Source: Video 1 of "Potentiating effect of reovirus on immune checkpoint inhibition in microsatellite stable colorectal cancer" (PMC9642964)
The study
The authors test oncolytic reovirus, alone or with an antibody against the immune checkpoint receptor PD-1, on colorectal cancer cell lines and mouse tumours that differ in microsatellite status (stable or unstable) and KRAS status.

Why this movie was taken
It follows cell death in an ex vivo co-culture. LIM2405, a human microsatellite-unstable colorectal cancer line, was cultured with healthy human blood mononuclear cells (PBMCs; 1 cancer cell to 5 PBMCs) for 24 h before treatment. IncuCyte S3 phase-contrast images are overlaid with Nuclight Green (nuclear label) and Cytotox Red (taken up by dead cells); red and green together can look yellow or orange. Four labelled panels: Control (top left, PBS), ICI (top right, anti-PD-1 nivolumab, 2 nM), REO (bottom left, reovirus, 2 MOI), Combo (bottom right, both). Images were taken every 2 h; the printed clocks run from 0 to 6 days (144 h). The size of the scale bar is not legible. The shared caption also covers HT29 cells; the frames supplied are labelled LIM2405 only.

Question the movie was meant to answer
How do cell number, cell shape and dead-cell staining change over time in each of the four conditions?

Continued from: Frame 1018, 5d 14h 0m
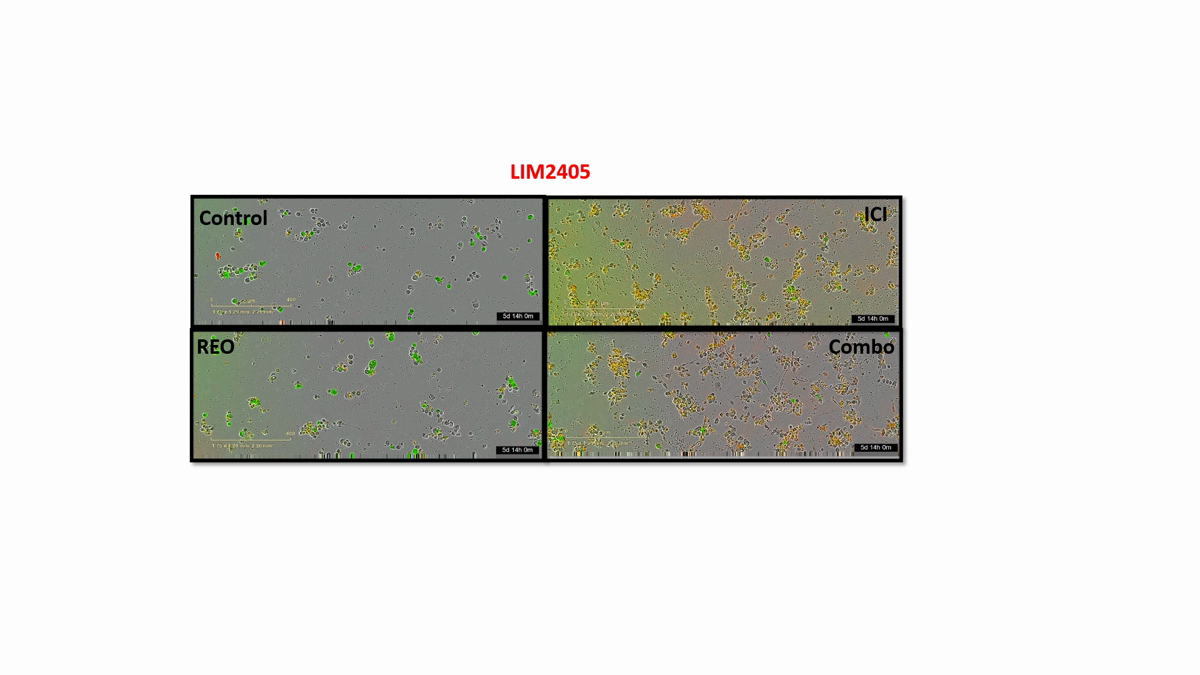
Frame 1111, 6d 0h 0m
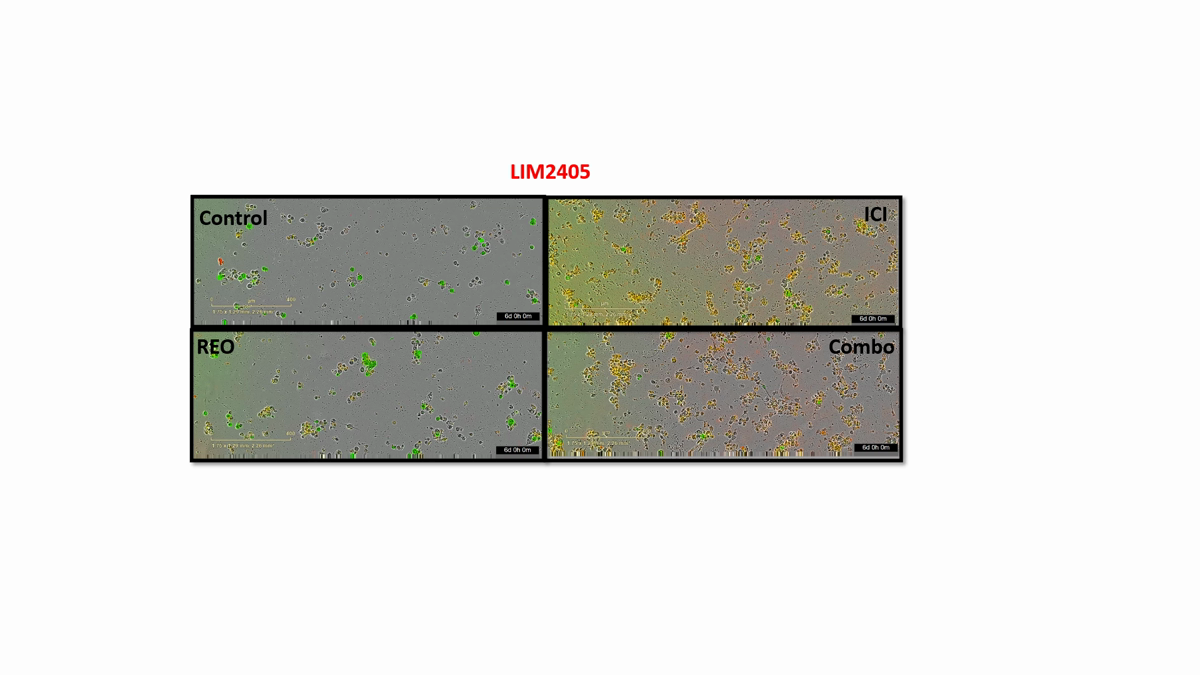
The cultures are approaching a rounded, poorly attached end state, with slow compaction replacing the earlier collapse. The tumour cells, probably LIM2405, draw Combo's largest aggregate tighter, mainly by 138 h, and REO cells gather into a compact, strongly Nuclight-labelled cluster while a few single labelled cells nearby disappear, having joined groups or detached. Residual actomyosin tension and cell-cell adhesion could pull surviving cells together, although passive clumping of loosened cells is also possible. ICI's knots barely move, as expected if many cells there are dead or no longer migrating.

Overlapping Nuclight and Cytotox label remains on nearly all labelled cells in ICI and Combo, with only a small further gain in area in ICI, so membrane failure there has probably largely run its course. Cells with Nuclight label alone are almost gone from Combo and rare in ICI, whereas similar numbers remain in REO and Control. About three fifths of labelled objects are positive in REO and two fifths in Control, where many rounded cells still exclude the dye. The endpoint fits more death in both antibody-treated wells, but their higher starting density prevents crediting PD-1 blockade alone, and Combo shows at most a slight excess over ICI.

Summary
LIM2405 tumour cells grow attached to the plate beside blood mononuclear cells. From other work, reovirus can lyse tumour cells and anti-PD-1 can release T cells from inhibition, but neither infection nor T-cell recognition is visible here. After an anomalous dense first image, sparse round tumour cells attach and spread in all four conditions from about 6 to 18 h. Many small cells, probably PBMCs, appear at 20 h, and Cytotox label rises, most in ICI and Combo. Loose cells are redistributed at 40 h, and at 48 h many PBMCs and much dead material disappear while the field shifts, probably a wash or treatment addition. The attached cells then migrate as long spindles, and label is lowest near 56 to 60 h. From about 70 h overlapping Nuclight and Cytotox label climbs again, fastest in ICI and then Combo, while most cells are still spread. From about 94 h cells retract and cluster everywhere. By 114 h about nine in ten labelled objects in ICI and Combo are positive. At 144 h REO is about three fifths positive and Control two fifths.

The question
The movie answers partly. Cell shape is clear: all four conditions go from round (2 h) to spindles (18 to 94 h) to rounded clusters (102 to 144 h), so rounding alone is not a treatment effect. Dead-cell label rises early, falls, then ends very high in ICI and Combo, intermediate in REO and lowest, but not absent, in Control. Combo lags ICI until about 108 h and then matches it, with at most a slight final excess. Cell number is only roughly readable: ICI and Combo start two to three times denser and receive several times more PBMCs per field, and clustering hides counts. REO and Control start alike, so their late gap is the cleaner hint of a viral effect, although REO holds about twice as many labelled cells by 66 h. Unequal density, one field per condition, uncertain treatment time and unidentified dying cells prevent assigning the late death to virus or antibody.

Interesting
First, Control cells retract and cluster while many still exclude Cytotox, so adhesion loss can occur without membrane failure. In the companion HT29 recording cells in Control and REO stay spread at 144 h, so six days with PBMCs do not by themselves cause it. Medium depletion, the 48 h handling or a trait of this line could. I am confident of the sequence, not the cause; culture without PBMCs, medium renewal and replating for viability would test it.

Second, in ICI and Combo the label rises before the cells let go: half or more of labelled objects are positive at 94 h, when the mesh is still spread, and Combo's last spindles retract only at about 120 to 126 h. Death may therefore help to cause detachment, rather than detachment causing death as in anoikis. Moderately sure, because dead PBMCs on the mesh could add label; single-cell tracking with a caspase-3/7 reporter and a caspase inhibitor would test it.

Third, Cytotox label rises after the probable PBMC arrival and falls by 56 h, even in Control, although one Control site persists. The sudden loss of small cells at 48 h suggests that washing removed much of the early dead material, with slower detachment or uptake by monocytes afterward. I am fairly sure of the fall, unsure of the cell type; separately labelled PBMCs, monocyte depletion and density-matched wells would test it.

